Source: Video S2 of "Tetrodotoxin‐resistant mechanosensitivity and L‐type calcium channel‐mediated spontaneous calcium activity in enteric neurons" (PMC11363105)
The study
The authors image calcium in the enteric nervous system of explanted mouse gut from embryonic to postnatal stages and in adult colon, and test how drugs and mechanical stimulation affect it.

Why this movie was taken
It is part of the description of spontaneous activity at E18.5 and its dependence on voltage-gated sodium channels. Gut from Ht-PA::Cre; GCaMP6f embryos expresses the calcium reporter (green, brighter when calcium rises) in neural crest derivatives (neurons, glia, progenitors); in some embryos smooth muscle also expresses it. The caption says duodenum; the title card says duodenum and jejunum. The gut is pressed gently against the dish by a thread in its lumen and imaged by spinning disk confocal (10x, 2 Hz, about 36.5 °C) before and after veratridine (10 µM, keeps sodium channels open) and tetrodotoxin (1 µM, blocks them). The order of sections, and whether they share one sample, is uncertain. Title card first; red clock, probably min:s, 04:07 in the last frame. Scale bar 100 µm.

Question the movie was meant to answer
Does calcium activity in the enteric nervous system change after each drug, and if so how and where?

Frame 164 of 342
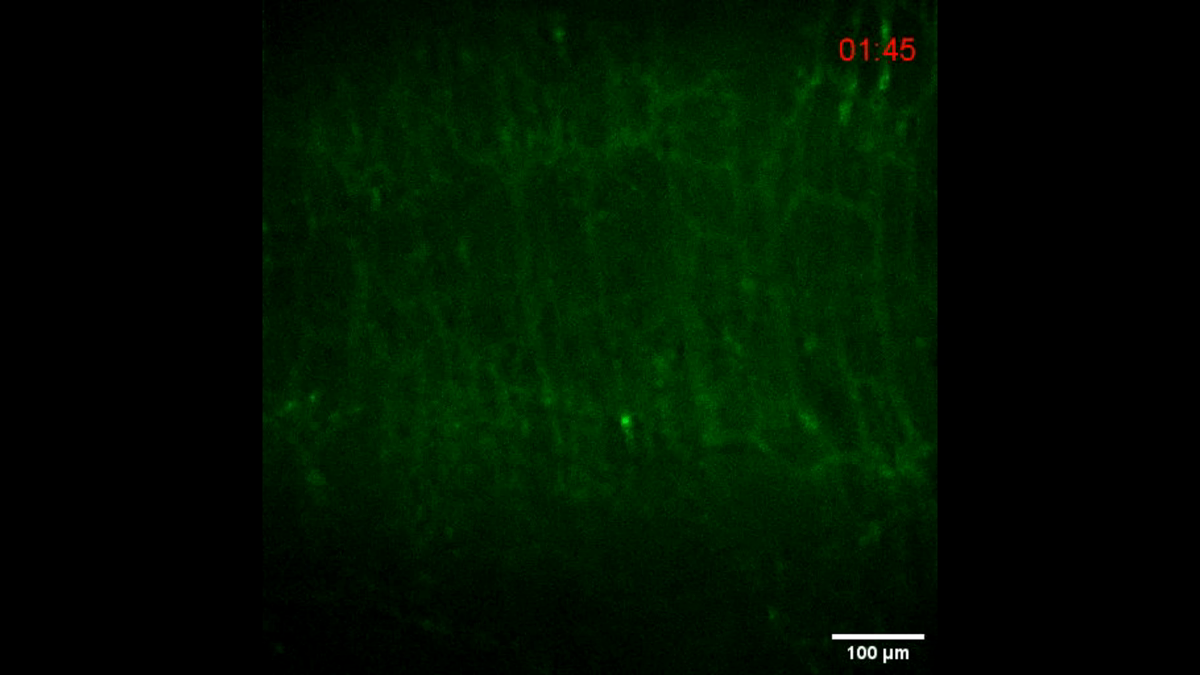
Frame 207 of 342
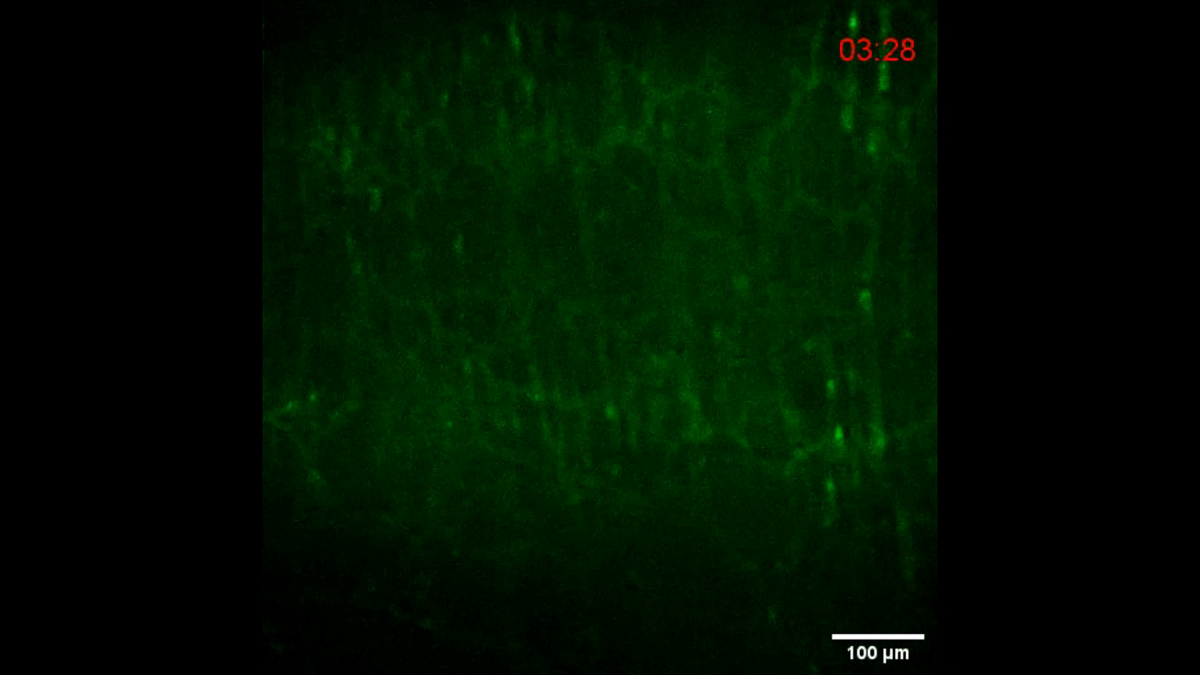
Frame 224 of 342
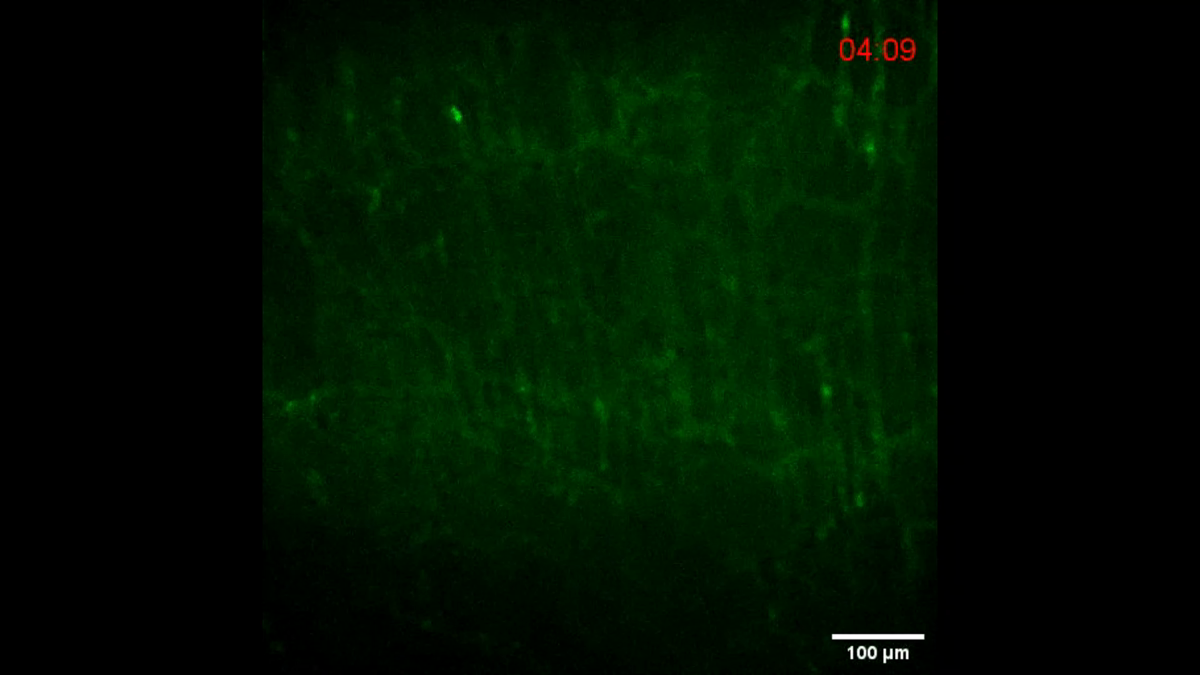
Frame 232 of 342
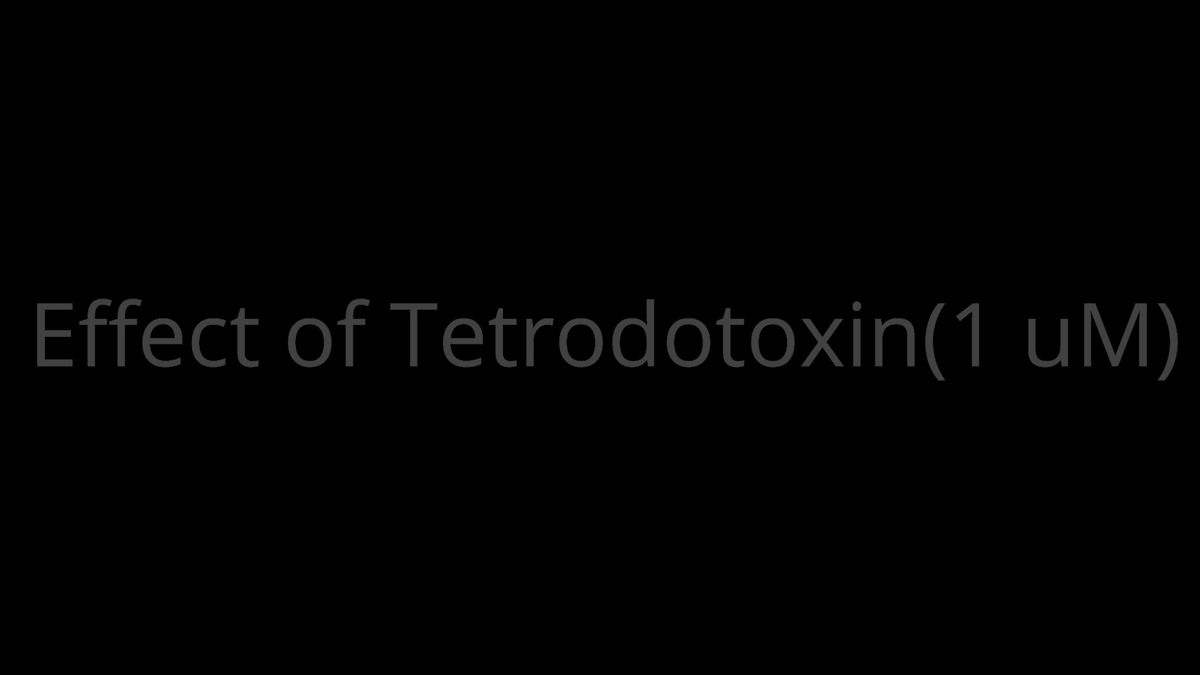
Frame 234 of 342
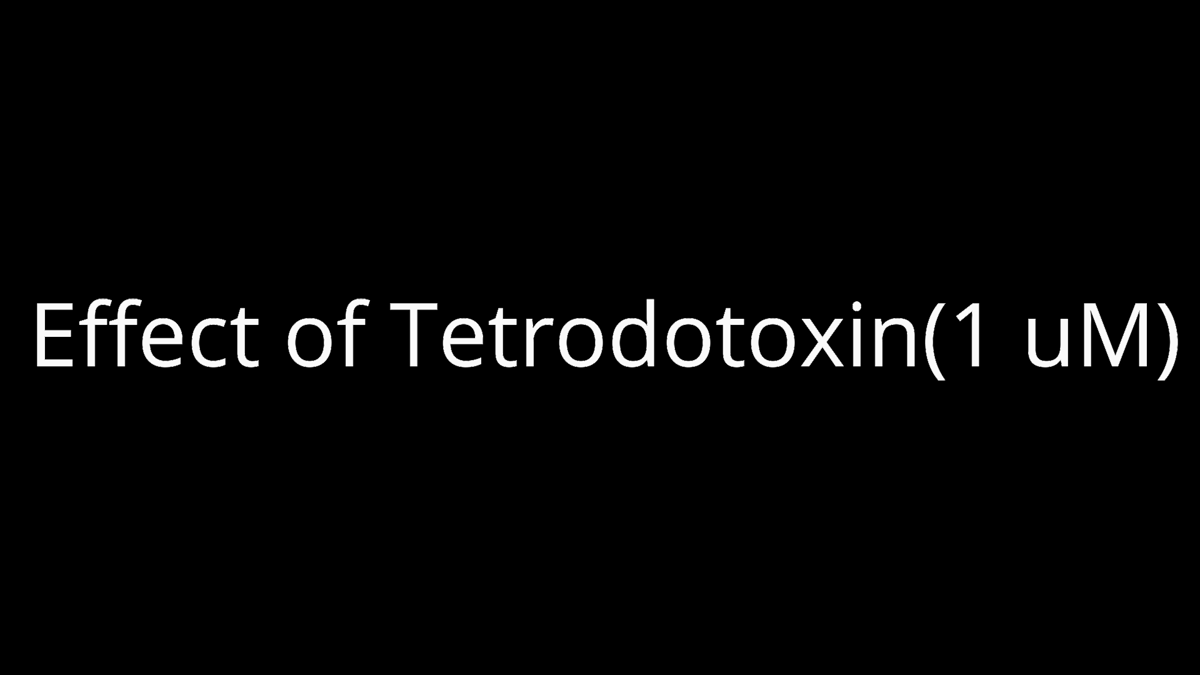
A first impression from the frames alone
A local ensemble at a bundle crossing lights together, fades, and lights again with extra members. Seen: a cell and parts of a neighbouring strand on both sides of the bundle brighten in one displayed step at 02:33, fade by about 02:55 and return from 03:09 with further neighbours. The rest of the field flashes out of step. The group stays lit for tens of seconds, longer than the usual 2 to 5 s. Inference: a small coupled module, through shared synaptic input, transmitter reaching glia, or electrical coupling, with recruitment growing between episodes.

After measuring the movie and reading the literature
Gut nerve-cell group lights as tissue narrows
In one fetal mouse gut treated with a sodium-channel opener, a small patch of nerve-plexus structures lit together twice, each time just after the local tissue began to narrow, so movement is as likely a trigger as wiring and chance is not excluded.

No test available here establishes a coupled module. The corrected whole-field search does not pick this site, and neighbours across the field light together no more often in the same step than chance. What follows concerns one patch, in one gut, in two episodes.

The observation itself holds. Where a lengthwise bundle meets circumferential strands, one bright cell and segments of the next strand on both sides of the bundle step up together at 02:33; the cell fades by 02:55; the group returns at 03:07-03:09 with two brief extra neighbours. The cell more than doubles in one displayed step, beyond noise. The group is loose, however. The right-hand cell had lit earlier and did not fade between episodes. The bright cell had four onsets: the lower segment joined three, the upper strand two. Members went dark at different times, so shared onset is seen but shared duration is not.

The first reader missed the motion. In the second episode the spacing between strands fell by 18-19%, about 20 µm, by two trackers; in the first by about 5% at most. Narrowing rose above baseline one to four steps before the light in both episodes. This mildly favours deformation exciting the cells over the cells driving contraction, and equally allows some focus or compaction effect: local background rose in the second episode. Focus alone is unlikely, since the cell fades while tissue is still narrowed and an unlit strand stays flat. The growing membership cannot be read as growing recruitment, because strain grew too.

The link with motion is itself weak. Across the cell's four onsets, convergence was not significantly raised (p 0.06), and strong flashes elsewhere do not follow convergence or speed.

The paper supplies a plausible mechanism, since compression raises calcium in this plexus for tens of seconds, and mouse myenteric neurons fire when their ganglia are deformed, though only briefly. Adult colon work already ties neuronal calcium to local movement. What remains new is a small, spontaneous fetal instance under veratridine. The paper plots only event frequency and says ganglia are not synchronised.

Cause and mechanism are untested: cell types, muscle activity, synaptic, glial and gap-junction coupling. No other opened movie has veratridine; one of three baselines shows local clustering, not motion-corrected. The original 2 Hz recording, motion-corrected, repeated with muscle contraction blocked, would decide.

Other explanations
1. Chance overlap of independently firing cells under veratridine, picked post hoc: about 30%. For: search-corrected test misses the site, field at chance, varying partners. Against: A, B strand and C share 2 of 2 long episodes; A-C share 3 of 4 onsets.
2. Wired module by synapse, glia or gap junction (first reader): about 15%. For: compact patch, same-step onset. Against: separate offsets, D earlier, A without C at 177, recruitment confounded by strain. Untested.
3. Focus or compaction artefact only: about 15%. For: in episode 2 background rose (36.6 to 44.8; bundle 54 to 65); narrowing precedes the light; field-wide, offsets follow motion as onsets do. Against: A nearly triples in one step and fades by 210 while the gap is still narrowed (94 px); an unlit strand is flat at 46.4.

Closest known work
Nearest: PMC11937701 (opened, passages), adult mouse colon: neuronal calcium responses before or after onset of local contractile movement, motion-corrected. Same kind of association; differs in age, region and no veratridine.
PMC11363105 (opened): source; compression raises ENS calcium at E18.5, but stimulus imposed and response broad.
PMC3388088 (opened, passages): mouse ileum and colon myenteric neurons fire on ganglion deformation, recruitment suggested with stronger stimuli; brief responses, imposed stimulus.
PMC4639702 (opened, passages): synchronised prolonged bursts in many myenteric neurons of adult colon, evoked, larger scale.
PMC4602087, PMC6391068: search text only, not opened.
Left as new: only a spontaneous, confined instance in veratridine-treated fetal small intestine, two episodes in one gut.

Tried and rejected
Field-wide onset-speed coupling (rank 0 of 58) rejected: strong events lost it (22 of 58) and offsets showed it too. Field-wide convergence test gave all onsets rank 6 of 58 (6 of 12 top windows vs 2.1 expected) but strong onsets rank 41 of 58, so not used as support. Control-section coupling rejected: flow reached 19 px per frame. A check stopped after two sections, so TTX and S4-S6 motion coupling are unmeasured. One tracking window jumped; a strand tracker failed. S5 clustering vanished when pairs under 25 µm were excluded.

